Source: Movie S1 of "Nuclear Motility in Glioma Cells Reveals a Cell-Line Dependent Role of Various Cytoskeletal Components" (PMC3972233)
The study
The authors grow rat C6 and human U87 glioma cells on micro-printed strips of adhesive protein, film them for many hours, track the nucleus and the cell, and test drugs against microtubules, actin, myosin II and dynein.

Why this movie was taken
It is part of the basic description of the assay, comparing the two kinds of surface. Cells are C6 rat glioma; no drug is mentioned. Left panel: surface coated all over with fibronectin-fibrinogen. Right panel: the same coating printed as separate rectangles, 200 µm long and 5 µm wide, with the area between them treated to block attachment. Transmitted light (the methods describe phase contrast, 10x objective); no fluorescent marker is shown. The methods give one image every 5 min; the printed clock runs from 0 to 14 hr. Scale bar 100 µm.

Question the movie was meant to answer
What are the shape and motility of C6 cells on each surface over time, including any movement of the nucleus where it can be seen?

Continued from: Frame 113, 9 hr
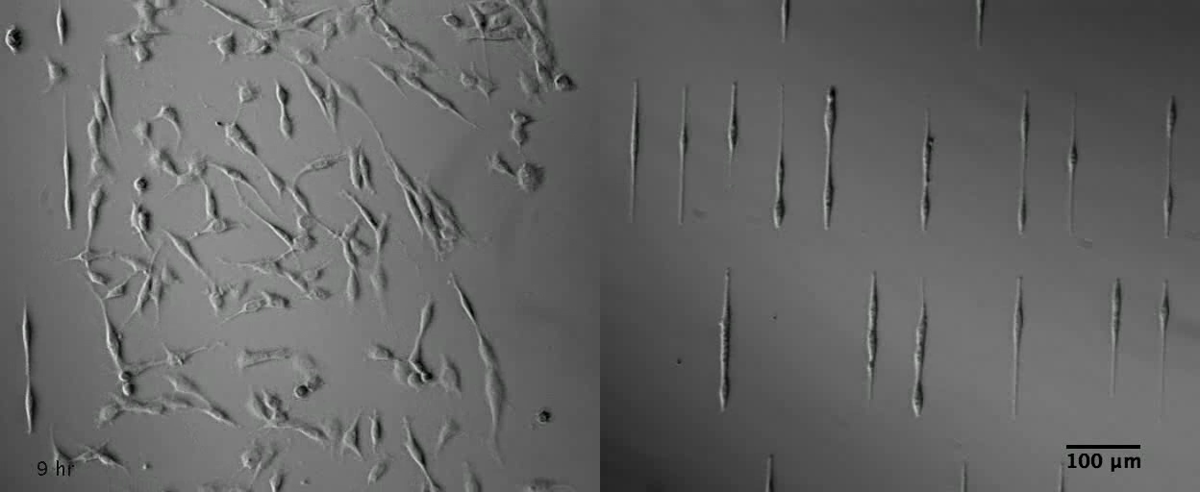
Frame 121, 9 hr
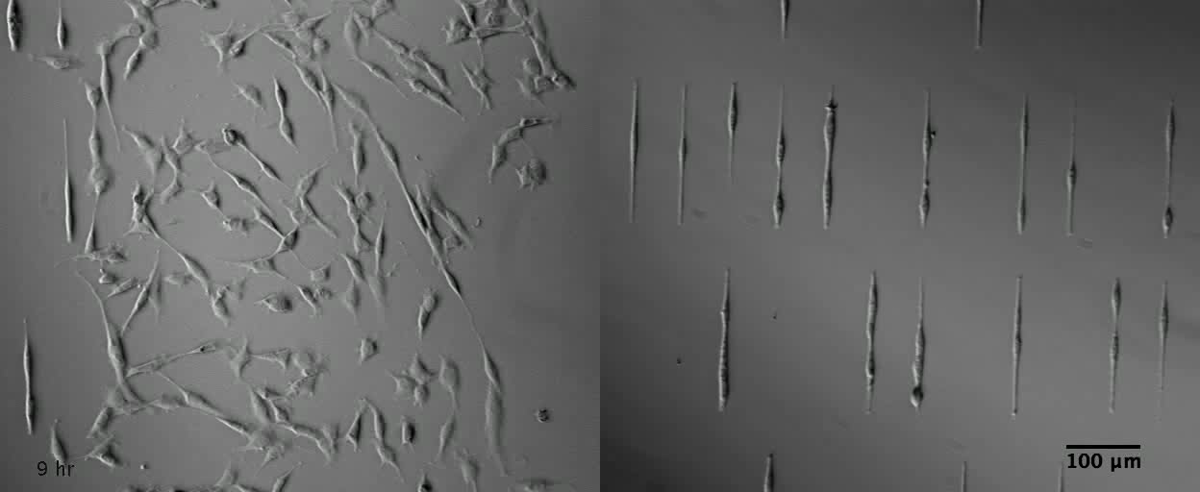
C6 daughters re-spread quickly on the open coating. One of the cells that rounded earlier becomes two-lobed about 15 min into the interval and starts flattening within one image; the already divided pair at the lower junction also flattens. The other rounded cell gives way to a star-shaped spread group without clear cleavage. The spindle attached above it then shortens abruptly into a compact body within about 10 min, probably actomyosin recoil after its contact let go. Another cell rounds and re-flattens without resolving into two.

On two strips, a single swelling resolves into two roughly 80 µm apart with no rounding, so overlapping mates are again the likely reading. More informative is a lone cell whose swelling descends about 25 µm while both ends stay put, as internal transport of the nucleus predicts; a similar descent on another strip is less telling, because two daughters lie superimposed there. Elsewhere, two lower strip mates become compact near their strip ends while the cells above stay elongated. They may be entering mitosis, but neither has cleaved.

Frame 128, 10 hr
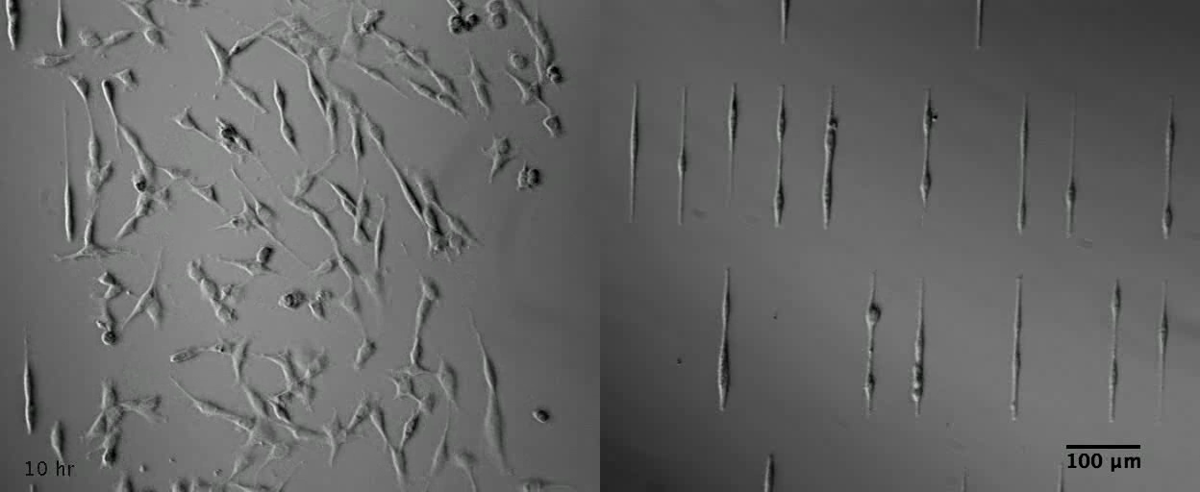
Tension held in the C6 network on the open coating is released this interval. A multi-cell junction lets go: within one image one arm shortens by at least 50 µm into a compact body, while another withdraws its tip about 60 µm over roughly 15 min. The first probably recoils under actomyosin tension; the second looks more like progressive retraction. A very long link elsewhere also breaks. Near the centre, a spindle rounds and is two-lobed about 15 min later, as expected of division; rounded cells also appear in a nearby cluster.

On the strips, one of the two compact lower mates cleaves along the strip and starts re-spreading, confirming mitosis there. A neighbouring strip's upper cell rounds up, outcome unknown. On another shared strip, one presumed nucleus travels about 40 µm from its partner, while elsewhere a swelling descends about 20 µm between nearly fixed ends, again consistent with internal transport.

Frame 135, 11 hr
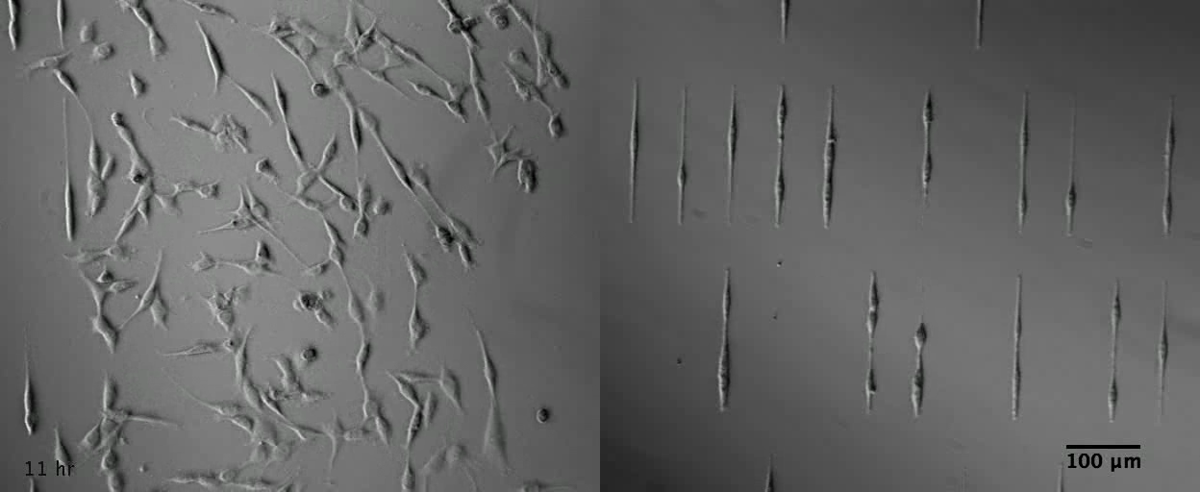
C6 cells on one shared strip resolve last interval's open outcome: the rounded upper cell was dividing. It stays compact for about 20 min beside a beaded thread, becomes two-lobed along the strip, then elongates again within another 10-15 min. On the neighbouring strip, an elongated upper body draws up from the bodies packed at the lower end until about 65 µm separates their swellings; it had stayed spread while the lower cell divided, so it is probably an undivided mate leaving the recent daughters. Elsewhere a presumed nucleus descends about 20 µm in a cell whose ends barely move, another small case favouring internal transport, while a second advances about as far toward its strip mate, leaving a thin process behind.

On the open coating, a long chain parts within about 10 min: the lower arm shortens into a club, as released tension would produce, while the upper cell rounds, perhaps entering mitosis. A compact dark body flattens into a ruffled, spread form within one image, and its tailed neighbour then detaches and compacts. A club-shaped cell also rounds, without clear cleavage. The persistently unspread cell is still round.

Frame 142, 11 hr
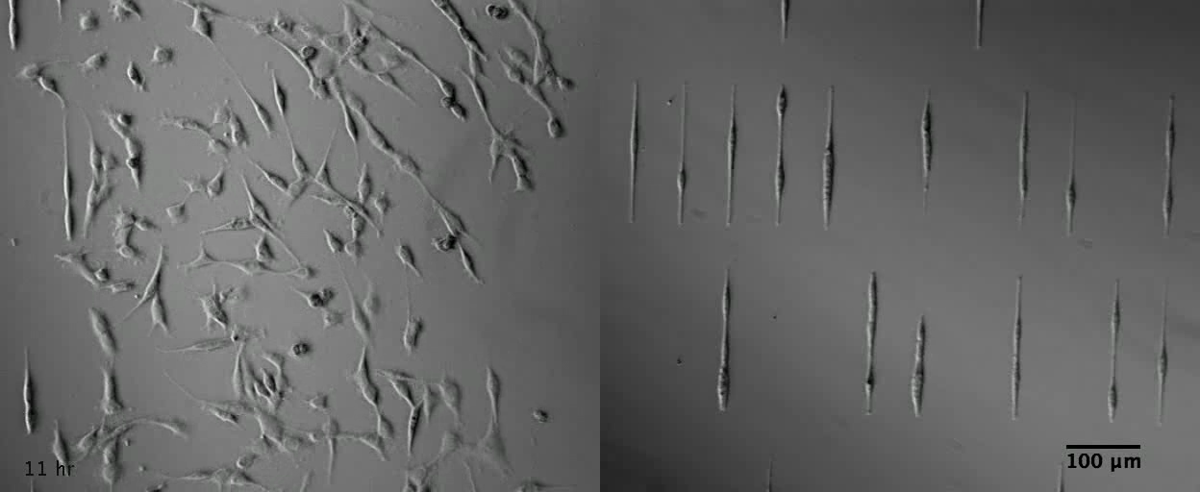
Another C6 cell divides within the confines of a shared strip. The upper cell rounds within one image, is two-lobed along the strip about 10-15 min later, and its products elongate over the next 5-10 min while the spread bodies below, probably the recent daughters and any other mate, stay interphase-like. Mates on one strip therefore divide about an hour apart here, each on its own schedule. On another strip, a presumed nucleus descends about 20 µm between nearly fixed ends, again favouring internal transport, while two other lone nuclei slow almost to a stop near the lower limit of their sweep.

On the open coating, a branched cluster comes apart in sequence. Its lower cell first lets go of side and lower neighbours and shortens into a ruffled crescent within about 10 min; the last link to the club-shaped cell above then thins and breaks. Actomyosin tension probably drives this. Nearby, a compact cell re-extends into a spindle and contacts a star-shaped group, so contacts form as others fail.

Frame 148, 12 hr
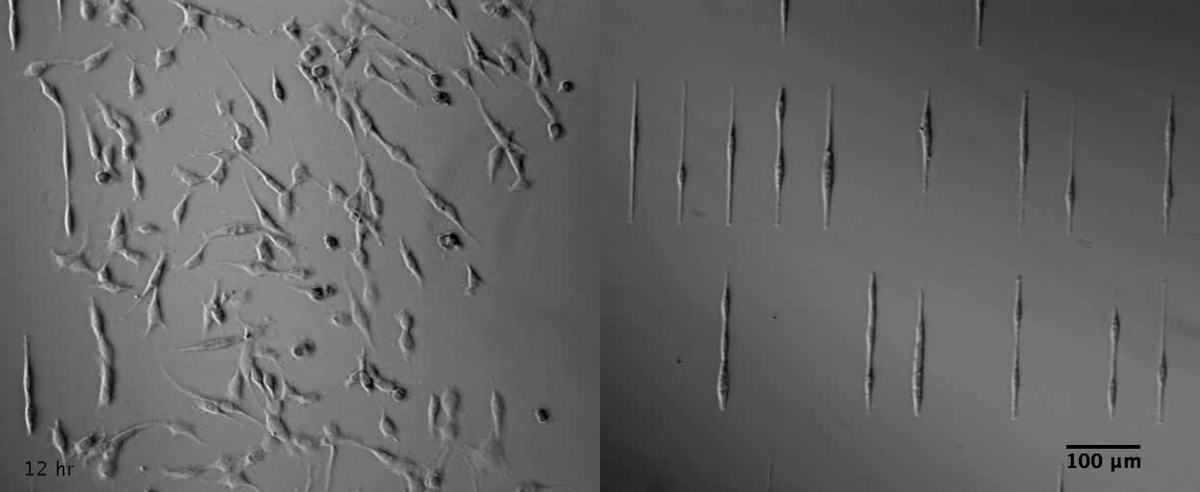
C6 cells on the open coating are exchanging contacts rather than migrating far. A spindle's long lower process lets go of the cell beneath within about 15 min, and the spindle then shortens into a compact oval, probably as actomyosin contraction takes up the released tension. A lower-right chain also breaks within one image, leaving its cells bunched apart from their former neighbours. Meanwhile two elongated cells near the left join end to end.

Several cells round up, including a spindle that does so within one image. A smaller cell compacts over about 15 min and stays round without cleaving, so mitosis is possible but unproven. The persistently unspread cell is unchanged.

On the strips, the newborn daughters of last interval's division re-extend: the upper tip on their crowded strip advances roughly 30-35 µm, mostly in the first 15 min, while the lower end stays anchored. Lone nuclei creep only about 5-15 µm, several of them near the turning point of a sweep, but on another strip one mate's swelling travels about 25 µm toward the strip end while its partner stays. Nuclear movement therefore slows around reversals without stopping everywhere at once.

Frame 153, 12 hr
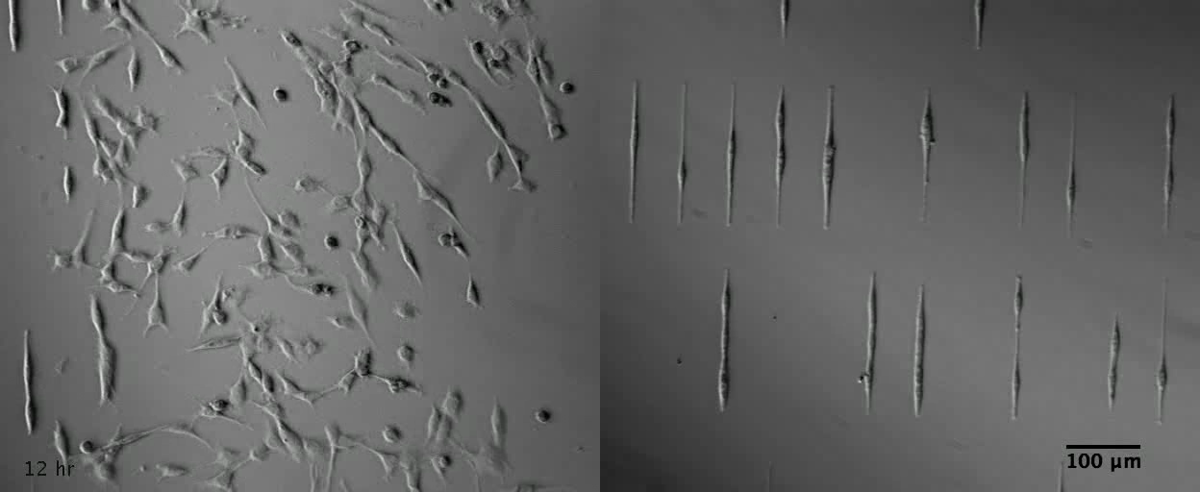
C6 cells on both surfaces let go of neighbours this interval. At the outer edge of the open panel, two spindles in line on what is probably a printed strip part: the lower end first draws up and thickens, then the link breaks within one image and leaves two short spindles, each about 50-60 µm long. They behave as strip mates do elsewhere. The pair that joined end to end nearby, on the coating, stays joined. In the central cluster, a necked cell parts from the cell below and shortens into a club within one image, while a curved spindle lower down collapses into a compact body about as fast. Such abrupt shortening suits actomyosin recoil after adhesions fail.

A rounded cell becomes two-lobed within about 5 min and then flattens into its neighbours, as expected of division. A nearby spindle rounds within about 10 min and has not cleaved.

On the strips in the other panel, no cell rounds. On one, the upper swelling moves about 25 µm toward its mate as the upper tip retracts by a similar amount, so rear contraction may contribute. Another pair of swellings also draws closer.

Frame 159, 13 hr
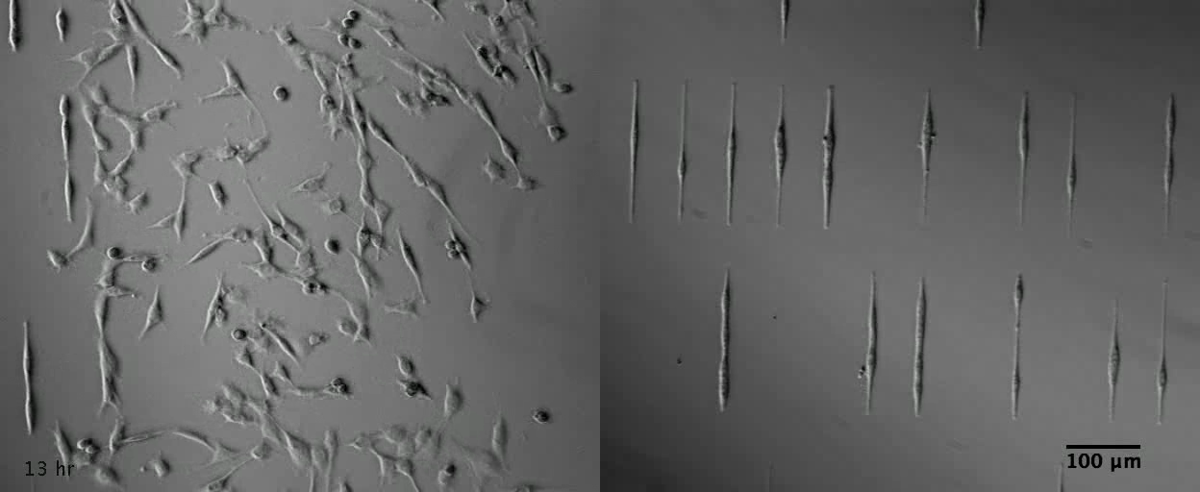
C6 cells on the open coating keep trading contacts for division. A spindle in the central cluster rounds within one image and is still uncleaved 15-20 min later, so mitosis is likely but unproven. Below it, a rounded cell becomes two-lobed in about 10 min, then its products flatten, as expected of division. At a square of linked cells near the left, two corner cells round up; one loses its process to the cell beneath, which is left as a tailed triangle. Rounding probably pulled that contact apart. The two separated spindles at the panel's outer edge lengthen again and meet end to end, closing a gap of roughly 40 µm. Because they are probably on a printed strip, the only track available leads them back together.

On the strips no cell rounds. On one shared strip the upper swelling travels about 30 µm into its mate while a thin process still holds the strip end. Elsewhere two mates that have packed together extend their upper tip about 20 µm while their joint swelling stays low, so protrusion again precedes any nuclear advance on that side.

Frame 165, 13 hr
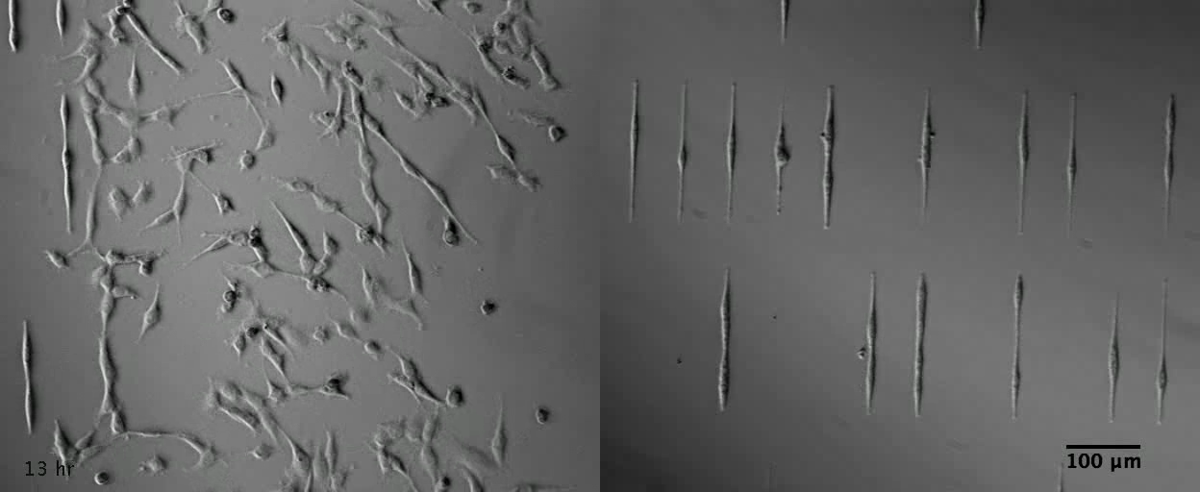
A C6 cell on one strip probably enters mitosis where two mates had just packed together; which of them it is cannot be told. The lower process withdraws within one image, leaving a beaded thread, and the body bulges into a compact mass while the upper end stays tapered. It has not cleaved 10 min later. Cells on the neighbouring strips stay spread, though two swellings on one of them draw apart, so the rounding is again a local event.

On the open coating, a rounded cell in the central cluster becomes two-lobed within one image and its products begin to flatten, as expected of division. Above it, a spindle loses a long process and rounds within 5-10 min; a third cell rounds within one image, uncleaved so far. Another round cell instead elongates and spreads against its neighbour without visible cleavage, so rounding remains an imperfect sign of mitosis.

The lowest cell of a long chain detaches, shrinks to a triangle and rounds over about 25 min. That is slower than the earlier snaps, suggesting progressive loss of adhesion rather than sudden recoil; mitotic rounding or death remain possible.

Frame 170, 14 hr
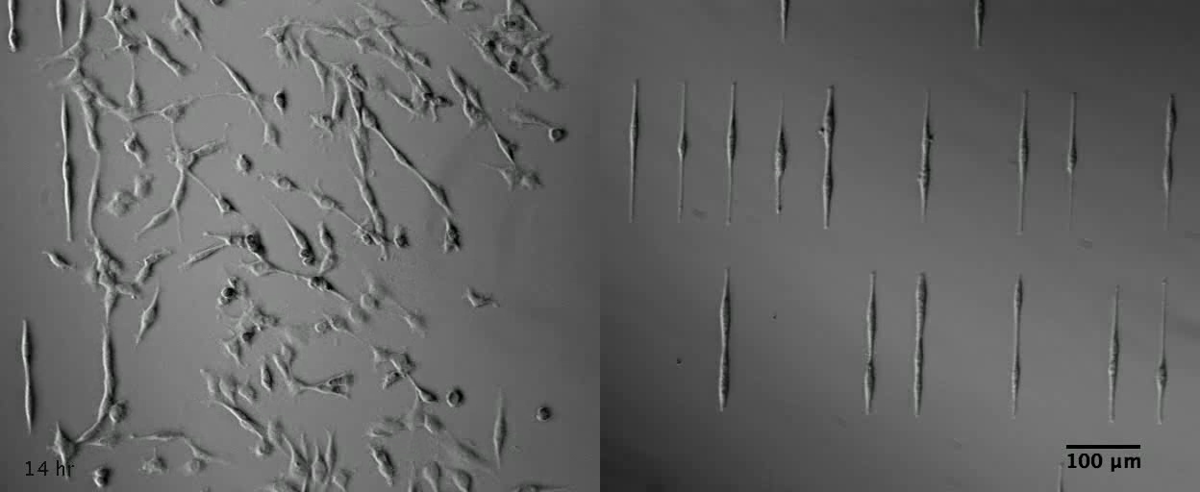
On one strip, the compact C6 cell left open last time was in mitosis. Its body becomes two-lobed along the strip within about 10 min, beside the beaded thread, and the products flatten within about another 10 min. By the end, a smooth spindle has re-formed over most of the former length. Elsewhere on the strips, two lone nuclei that had turned near the lower end about 2.5 hr ago rise another 15 µm between nearly fixed ends, about 0.6 µm/min, as internal transport predicts, and on a strip where two mates lie packed together the upper tip extends by about 15 µm.

On the open coating, a spindle beside the central cluster lets go of the cell below, shortens over about 15 min, then rounds within one image near its former upper end. Actomyosin contraction after rear release probably pulls it in, although mitotic rounding is possible. In the cluster, a rounded body appears two-lobed by the end, probably early cleavage. One isolated round cell spreads within one image and does not visibly split, while another stays round, so unspread cells have different fates.

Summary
C6 glioma cells grip fibronectin-fibrinogen, extend actin-driven protrusions, retract their rear and shift their nucleus. Adhesion geometry channels these steps. From 0 hr the open coating holds polygons, spindles and branched cells; by 14 hr many are linked in chains and clusters. Contacts form and break throughout, and cells often shorten abruptly when links fail (9-12 hr), probably through actomyosin contraction.

On the strips, cells stay uniaxial spindles for 14 hr, rounding mainly to divide and then re-elongating, often within half an hour. Their main behaviour is nuclear oscillation. On all five strips that hold one undivided cell throughout, the presumed nucleus sweeps back and forth: most sweeps cover 55-140 µm and last 2-5 hr, with two to five reversals per cell. Hourly mean speeds reach about 1.2 µm/min and average about 0.4, falling to 0.2-0.3 after 12 hr. Reversals usually come tens of micrometres short of the strip ends, and processes often stay attached. Tips can advance first, with the nucleus following or lagging (3 hr); other cells retract the rear as the swelling moves (7 and 9 hr). Internal transport fits many of these cases, but the motor is not shown. At least twelve divisions occur on the right-hand strips, staggered between cells, with lobes in line with the strip.

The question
The movie answers the shape question clearly: cells on the open coating are varied and changeable, whereas strip cells are one-axis spindles (compare 0, 8 and 14 hr). It answers the motility question partly. Open-coating cells protrude, crawl and exchange contacts without a common direction; strip cells extend, retract and shift but remain confined. Open-coating cells collide too often here for a fair comparison of speed or persistence.

Nuclear movement is visible on strips as a moving swelling: on one upper-row strip it turns at about 1.6, 4.6, 7.7 and 11.3 hr, alternately near the upper and lower ends. In the study's companion movie, a C6 nucleus stained with Hoechst likewise travels about 100 µm along a strip between 3 and 7 hr and then returns, so the swelling is very probably the nucleus. Overlapping cells and divisions confuse shared strips, and the mechanism is untested here.

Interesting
1. Nuclei reverse repeatedly in cells that often still span most of their strip, and neighbouring strips are not in step. This could reflect alternating polarity or a tug-of-war between motors, rather than an outside signal. Sure of the movement, unsure of the cause. Test: label nuclei and centrosomes, then inhibit dynein or myosin II.

2. Daughters often re-spread along the mother's axis, beside beaded threads (2 and 6 hr), though one open-coating division lay oblique (7 hr). Retraction fibres may store division orientation; on strips the printed edge alone could align daughters. Moderately sure. Test: cut the threads by laser and image spindles.

3. Straight spindles at the outer edge of the "open" panel match the printed strips in length and spacing, so they are probably on strips beside the coated area; the pair there that parts and rejoins at 12-13 hr behaves as strip mates. The cell that stays round from 0 to 14 hr lies in the cell-free margin opposite, perhaps beyond the coating. Fairly sure of the strips, less of the margin. Test: image labelled fibrinogen and exclude these cells from tracking.

